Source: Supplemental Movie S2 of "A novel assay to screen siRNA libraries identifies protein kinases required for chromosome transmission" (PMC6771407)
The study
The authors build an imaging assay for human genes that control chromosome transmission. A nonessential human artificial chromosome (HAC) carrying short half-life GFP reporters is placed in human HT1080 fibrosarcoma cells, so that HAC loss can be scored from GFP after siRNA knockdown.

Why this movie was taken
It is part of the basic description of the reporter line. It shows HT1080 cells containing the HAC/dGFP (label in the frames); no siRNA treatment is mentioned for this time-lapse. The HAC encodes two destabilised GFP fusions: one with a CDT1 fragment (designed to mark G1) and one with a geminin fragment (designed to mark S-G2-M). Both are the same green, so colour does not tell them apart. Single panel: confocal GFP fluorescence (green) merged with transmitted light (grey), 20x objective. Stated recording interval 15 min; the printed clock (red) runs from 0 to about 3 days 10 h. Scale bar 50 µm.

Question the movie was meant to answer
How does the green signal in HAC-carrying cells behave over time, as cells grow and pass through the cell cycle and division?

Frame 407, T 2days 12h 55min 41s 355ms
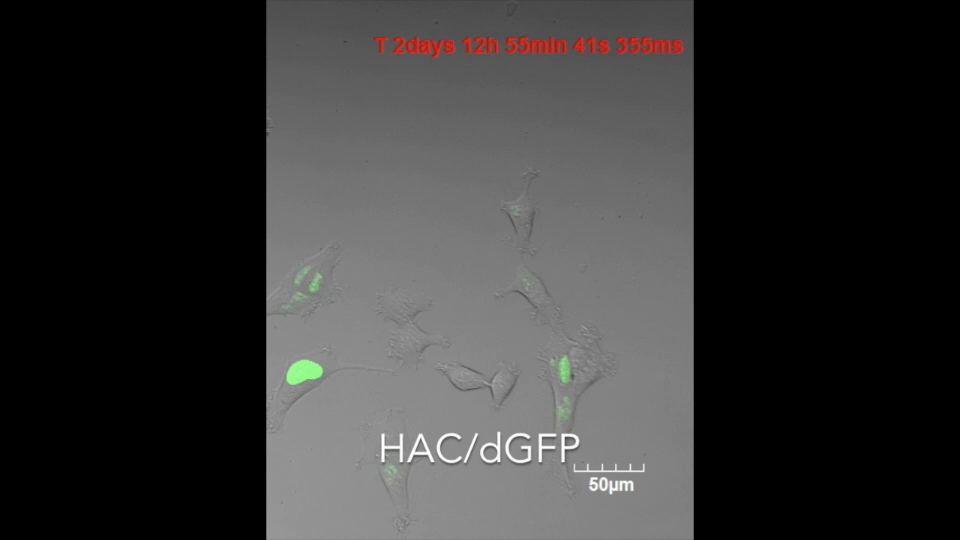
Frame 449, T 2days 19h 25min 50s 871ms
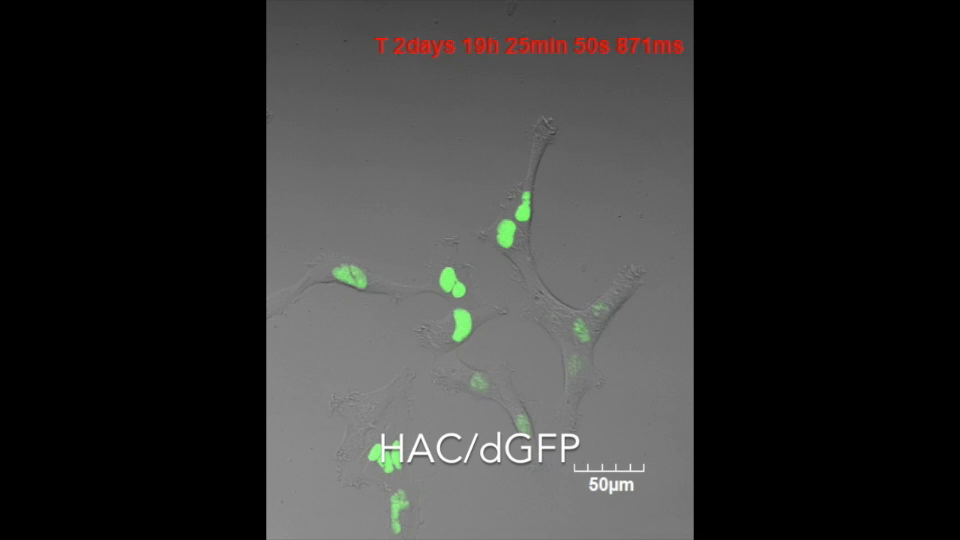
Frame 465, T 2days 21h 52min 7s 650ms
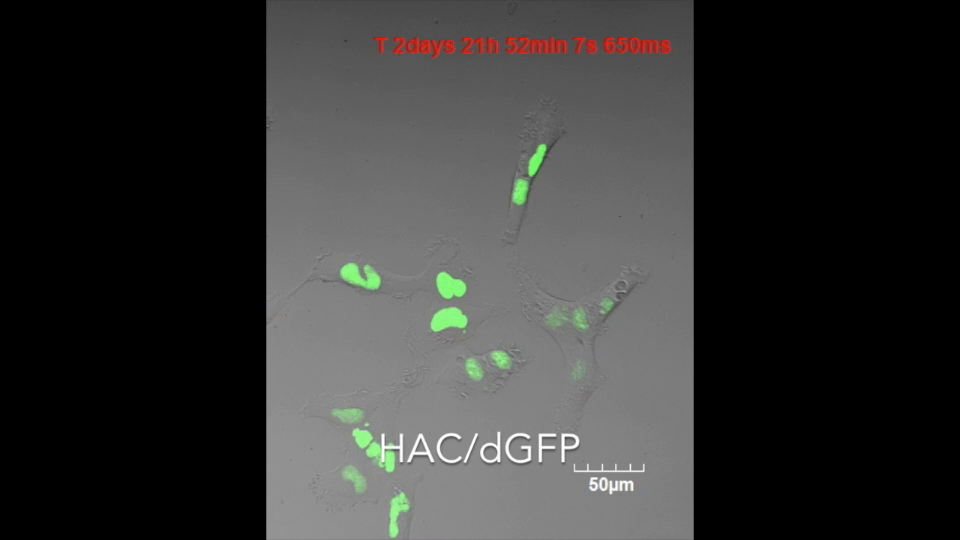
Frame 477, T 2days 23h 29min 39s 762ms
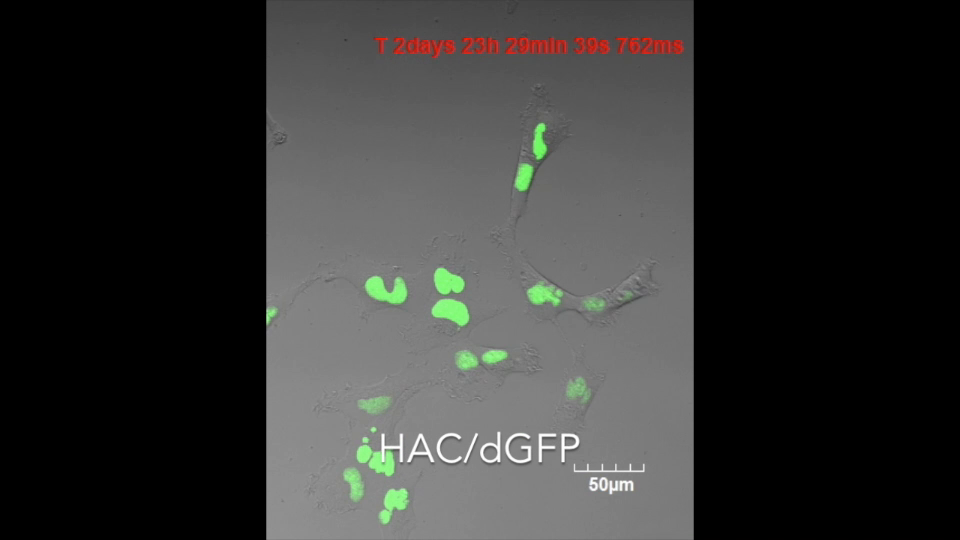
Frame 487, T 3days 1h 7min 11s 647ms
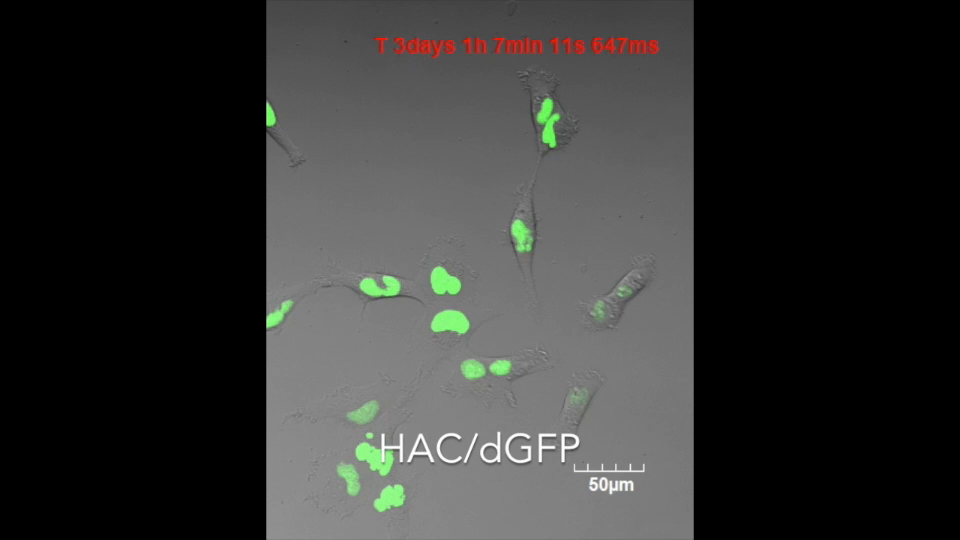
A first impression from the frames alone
Mothers that lose GFP early in mitosis may produce daughters that rebuild it late. Seen: two mothers went nearly dark before a furrow formed. The former loss candidate was dark by about 58.5 h, before full rounding. The lobed migrating cell was faint by about 73.4 h. Both of their families regained GFP only about 5 h after division. The C-shaped-nucleus cell kept GFP until about anaphase, and its family regained signal in about 2 h, as did several others. Known: APC/C destroys geminin fragments from late mitosis, and CDT1 fragments can accumulate in G1. Inference: an inherited state may link the two ends of mitosis. Candidates are low HAC output, a small geminin-fusion pool or unusually active degradation. In both late families the two sisters share the delay, which suggests the mother sets it. Only two families show the pairing, so coincidence is possible.

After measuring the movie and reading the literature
Dim mothers, late-glowing daughters: likely a recording limit
In 2 of 15 cell families the mother lost its green light before splitting and its daughters were the slowest to glow again, but both mothers had also blinked dark and back while not dividing, so a single-slice recording of weak cells is a likelier cause than an inherited state.

Untested first: the movie has one optical slice and one colour, so total GFP and the separate fusions cannot be measured. The reader's own refuter, defocus, stays open, and new evidence favours it.

What is seen. In 2 of 15 families the mother went dark before furrowing and the daughters relit last. D14 falls from 15,484 to 80 units in one interval and is zero at seven rounded time points, 2.1 h before furrow. D16 falls from 45,999 to 2,588, 0.7 h before furrow. The other 13 mothers keep 0.46-0.85 of nuclear brightness on rounding, against 0.00 and 0.09. Daughters relight at 5.4-5.9 h and 4.7-5.0 h; other families average 1.4-4.0 h. Rounded neighbours in the same frames are bright. The observation stands.

What speaks against a link. Retention does not track relight time (rho -0.35, p 0.20; rho 0.00 without the two). Being lowest and latest together has chance 1/105, but it was noticed afterwards. D7 and D12, about 3.9-4.0 h, are late with mothers green to the furrow; the reader missed them. Sisters agree within 0.5 h in 12 of 15 families, so shared delay is ordinary. Most tellingly, both dark mothers blinked earlier, in interphase: D16 was faint at frames 449-455 and again at 464, bright between and after, and D14 vanished at 377 and returned. Ten other mothers, tracked the same way, show no such dip. Daughters in late families D7 and D12 flicker too. Dim or out-of-slice cells would look early-dark and late-lit with no biology linking the two.

What speaks for it. D6 was about as unclipped as D16 but kept about 0.8. D14 stayed dark for seven points, and both rounded cells look normally placed in transmitted light, which is not confocal.

Movie S1 separates the fusions: CDT1 cells relight within about 1.2 h; geminin cells stay bright to the furrow and relight about 5 h or 11 h later. Losing one fusion cannot give dark mitosis and late return; both would have to be weak, an inference.

Source: Fig. 1B draws geminin-GFP present in M; Fig. 2 holds endpoint loss rates; the text reports no such pairing. The nearest opened paper, PMC7736809, covers mother control of daughter S-phase entry, not reporter loss.

Verdict: a real pattern in the recorded slice, in two families, most likely a recording limit plus normal timing variation. Inherited state: about 7%.

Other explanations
1. Low output of both HAC reporters, inherited (about 17%). For: one missing fusion cannot give the pair. In S1, CDT1-only cells are dark well before division but relight in about 1.2 h or less; geminin-only cells stay bright to furrow but relight late. D14 is dim. Against: D16 reached near-clipping at 487; D6, similarly unclipped, behaved normally.

2. Pure coincidence of a real early loss with a real late G1 signal (about 10%). For: late relight occurs without early loss in D7, D12 and S1. Against: 1/105, post hoc.

3. Early or unusually active geminin-fragment degradation (about 5%). For: D16 loses over 90% in one interval at rounding. Against: S1 geminin mothers keep signal while rounded (nuclear p95 about 94, then about 55 after rounding); it should not delay the CDT1 signal.

4. Mitotic stress or light damage (about 3%). For: D14 has the longest rounding (7 points against 2-5). Against: D16's rounding is ordinary (3 points); D6 (5 points, lobed) relit at 2.3 h and D13 (lobed) at about 1.8 h. Time in movie versus delay: rho 0.41, p 0.13.

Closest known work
Nearest opened: PMC7736809 (passages), a review: mother-cell mitogen and DNA-damage history sets daughter S-phase entry. Same: mother influences daughter timing. Differs: Rb/CDK state, not reporter loss before furrow. Left as new: only a claimed tie between pre-furrow loss and late return, 2 families.

PMC6449696 (passages): heritable factors make sisters similar while phases are uncoupled. It makes the shared sister delay ordinary.

PMC12271079 (passages): modelled inherited transcription rates, strong sister and weaker mother-daughter correlation. Differs: cycle durations.

PMC10958192 (passages): Fucci(SA) probe design, SCF-Skp2 and APC/C-Cdh1 sensitivity. No early-loss class in passages read.

Abstracts only: PMC4946878 (prolonged mitosis and p53 arrest), PMC6712056 (cyclin A2 loss during the checkpoint), PMC9806258 (later HAC/GFP assay).

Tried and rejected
- Needed but impossible here: z-integrated GFP, separate colours, NEBD/anaphase marker, many more families. The reader's own refuter (defocus) therefore cannot be excluded.
- Run and against the link: correlation, late families without early loss, interphase blinking of both mothers.
- Run and for it: same-frame controls, D6 comparison, transmitted-light match, 1/105 ranking.
- One missing fusion: rejected with S1.
- Slow rise rather than lag: D14 daughter 216, 1,132, 2,332, 4,412 per interval still extrapolates to about 5 h.
- Frame repeats do not shift times; extra partial-repeat frames did bias the interval count in a check, so clock times are used.
- Shared ancestry: D14's and D12's mothers both come from D6; D16's parent could not be resolved in the crowd.
- D11, D15, D18-D20 left out: text overlap, contact, edge or too late.

